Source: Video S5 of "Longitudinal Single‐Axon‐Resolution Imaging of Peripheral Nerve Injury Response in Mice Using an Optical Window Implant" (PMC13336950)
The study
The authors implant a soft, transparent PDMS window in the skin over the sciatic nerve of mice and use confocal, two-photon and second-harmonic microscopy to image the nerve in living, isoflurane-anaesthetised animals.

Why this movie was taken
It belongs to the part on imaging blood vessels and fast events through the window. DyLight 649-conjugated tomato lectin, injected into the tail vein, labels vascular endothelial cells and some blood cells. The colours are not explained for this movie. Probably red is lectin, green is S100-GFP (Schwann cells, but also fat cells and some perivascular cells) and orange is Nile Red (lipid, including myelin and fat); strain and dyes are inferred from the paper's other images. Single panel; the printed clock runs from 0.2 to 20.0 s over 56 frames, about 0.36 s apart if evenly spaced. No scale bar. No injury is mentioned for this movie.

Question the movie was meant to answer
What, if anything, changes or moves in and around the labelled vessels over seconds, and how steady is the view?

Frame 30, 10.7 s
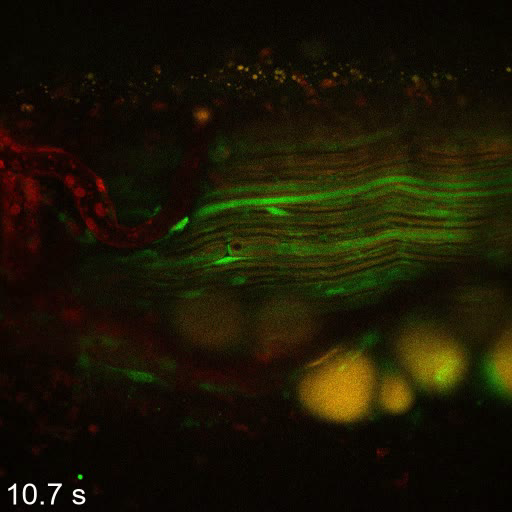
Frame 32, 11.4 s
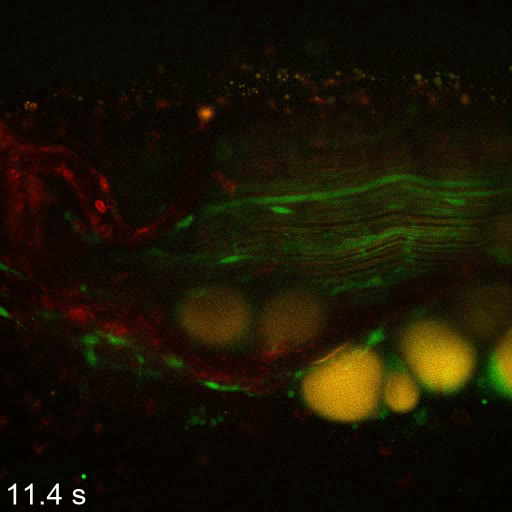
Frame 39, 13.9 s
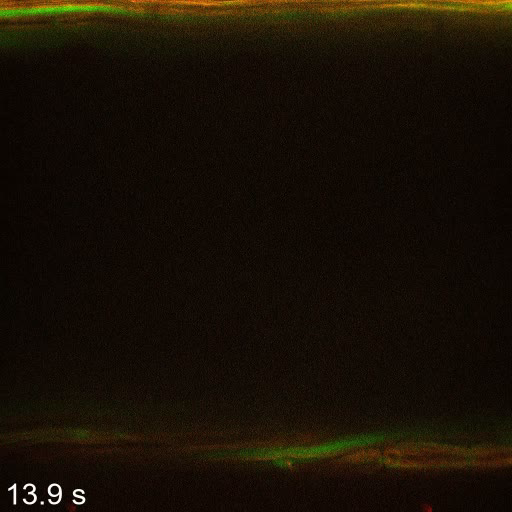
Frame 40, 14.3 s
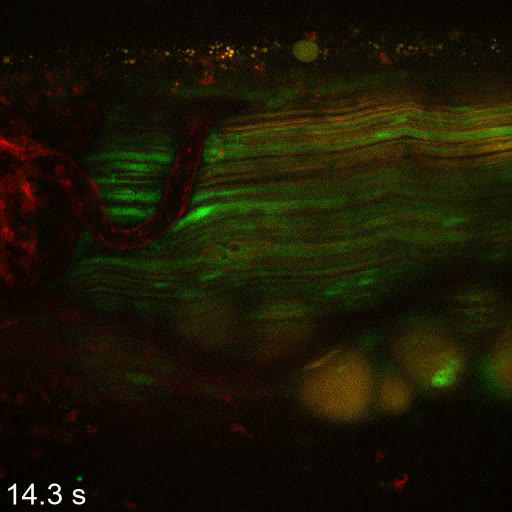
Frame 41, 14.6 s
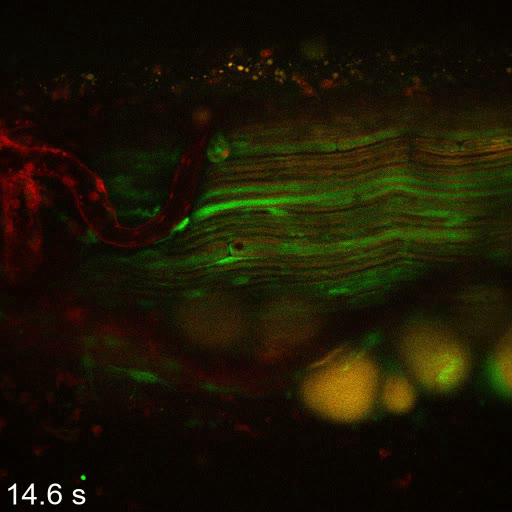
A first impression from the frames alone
Several lectin-labelled bodies creep in single file along one wall, in one direction, even across abrupt tissue jerks. Seen: rounded lectin-positive bodies advance away from the bend at about one to two cell widths per second over frames 32-38, 42-48 and 51-56, keeping to the inner wall. Fixed landmarks in the same vessel do not move with them. Known: slow wall rolling is typical of leukocytes in activated venules. Inference: the nerve-sheath venule is activated, perhaps by surgery, the implant, chronic imaging or the injected lectin. The movement survives the fourth and fifth jerks, so adhesion seems to withstand brief tissue displacement. The preference for one wall of a bend is also worth testing, since it could reflect low shear or local selectin expression. The movie was made to show fast vascular events, so an inflammatory signature in an apparently uninjured nerve would matter for every injury baseline.

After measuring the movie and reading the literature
White-cell-like bodies roll slowly along a nerve vessel
In one small vessel of a living mouse's sciatic nerve, four round lectin-stained bodies crept in stop-and-go steps along one wall, roughly one body width per second and all the same way, which looks like ordinary white-blood-cell rolling, although no cell marker, flow measurement or uninflamed control was available to prove it.

What cannot be tested comes first: the movie has no leukocyte marker, flow measurement, scale bar or uninflamed control. Cell identity and cause are therefore inference.

The movement itself is real in the one vessel where it can be seen. Four round lectin-stained bodies creep away from the bend along the inner wall, and a fifth, off that wall in projection, creeps more slowly. Automatic tracking without a direction prior gave eight segments: six away from the bend, none back, two still. Single steps were 34 away, 4 back and 10 still on the inner wall (shuffled p = 0.0005), against 9, 10 and 16 on the outer wall. Speeds vary, about 0.4-1.8 body widths per second, and some bodies stop.

Focus is the obvious trap, and the authors say breathing shifts it. Yet frames matched for focus still show displacement, position follows time rather than focus, and the opposite wall and a landmark stay put. Before frame 28 the vessel is out of focus, so onset is unknown.

The simplest biology is leukocytes rolling on a small vein wall: round cells, wall contact, stop-and-go, arrests. Clumps of red cells made by the lectin remain possible, because lectins can coagulate red cells, and only some bodies show even a weak dimmer centre. Slow drift without adhesion is also not excluded.

Three of the reader's stronger claims shrink. Survival through jerks is fairly clear for two of five bodies, by hand linking only. 'One wall' is contradicted in part by the fifth body and by S3, a depth stack of apparently the same vessel with bodies on both walls. 'Activated vessel' is possible, but surgical exposure alone induces rolling in mouse muscle venules, and nothing here separates surgery, implant, dye or normal marginal rolling.

It repeats in none of two other movies. S4 shows fast streaks with no persistence above chance, 13.4% against 14.5%, while the same measure gives 64% against 19% in the main movie. It is another vessel and its frame interval is unknown.

The paper mentions tracking of lectin-brightened blood cells in S4 and S5, and immune trafficking as a future use, but the parts I read do not describe rolling. The supplement has nothing on vessels; Fig. 2k could be read only by caption. The nearest opened paper is rolling in cremaster; a review proposes such imaging in nerve. The search covered openly licensed titles and abstracts only. What is left as new is the site, a textbook behaviour seen in a nerve vessel.

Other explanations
1. Red-cell clumps or platelet aggregates caused by the lectin: about 12%. For: lectins are reported to coagulate red cells in vivo (PMC8584019); ring contrast is weak in some bodies. Against: similar 10-11 px round bodies. Not excluded.
2. Slow free flow of cells beside the wall without adhesion: about 7%. For: flow was not measured. Against: stops and starts, B slowing from 18 to 4 px/s.
3. Aliasing of fast cells: about 3%. Against: 64% against 19% frame-to-frame persistence, absent in fast-flow S4.
4. Shifting focal section or drift: about 3%. For: the paper itself says breathing shifts focus in S4 and S5. Against: focus-matched displacement, static opposite wall and landmark.

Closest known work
Nearest, PMC3102115 (opened): leukocytes roll at 33 um/s in 30 um mouse cremaster venules after surgical exposure, abolished by P-selectin antibody. Same: one-way slow wall movement after surgery. Differs: tissue, identity test; our speed is uncalibrated.
PMC4702318 (opened): review proposing intravital imaging of leukocyte traffic in nerve microvessels; advises avoiding epineurial vessels; no nerve movie in passages read.
PMC7758475 (opened): sural-nerve two-photon window, red-cell flow only in passages read.
PMC3543396 (opened): two-photon sciatic nerve with vessel dye and motion filter; no rolling in passages read.
PMC5098908 (opened): neutrophil slow rolling, about 1-1.6 um/s in chambers.
PMC8584019 (opened): tomato lectin vessel label, red-cell coagulation caution.
PMC9375156 (not opened, abstract): neutrophils gather at the epineurium after nerve injury.
Left as new: only the site (a sciatic nerve vessel through a window) and the lectin-only view of it.

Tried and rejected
Whole-frame registration: jumps at frames 20, 21 and jerks, replaced by a fixed wall body. Far-limb kymograph for bulk flow: no trackable direction or speed. Frames 1-28 for onset: out of focus. S3 as time series: depth confounded. In-plane scale from S3: only depth is labelled. First S4 persistence test had no positive control; rerun with one. Fig. 2: not available.

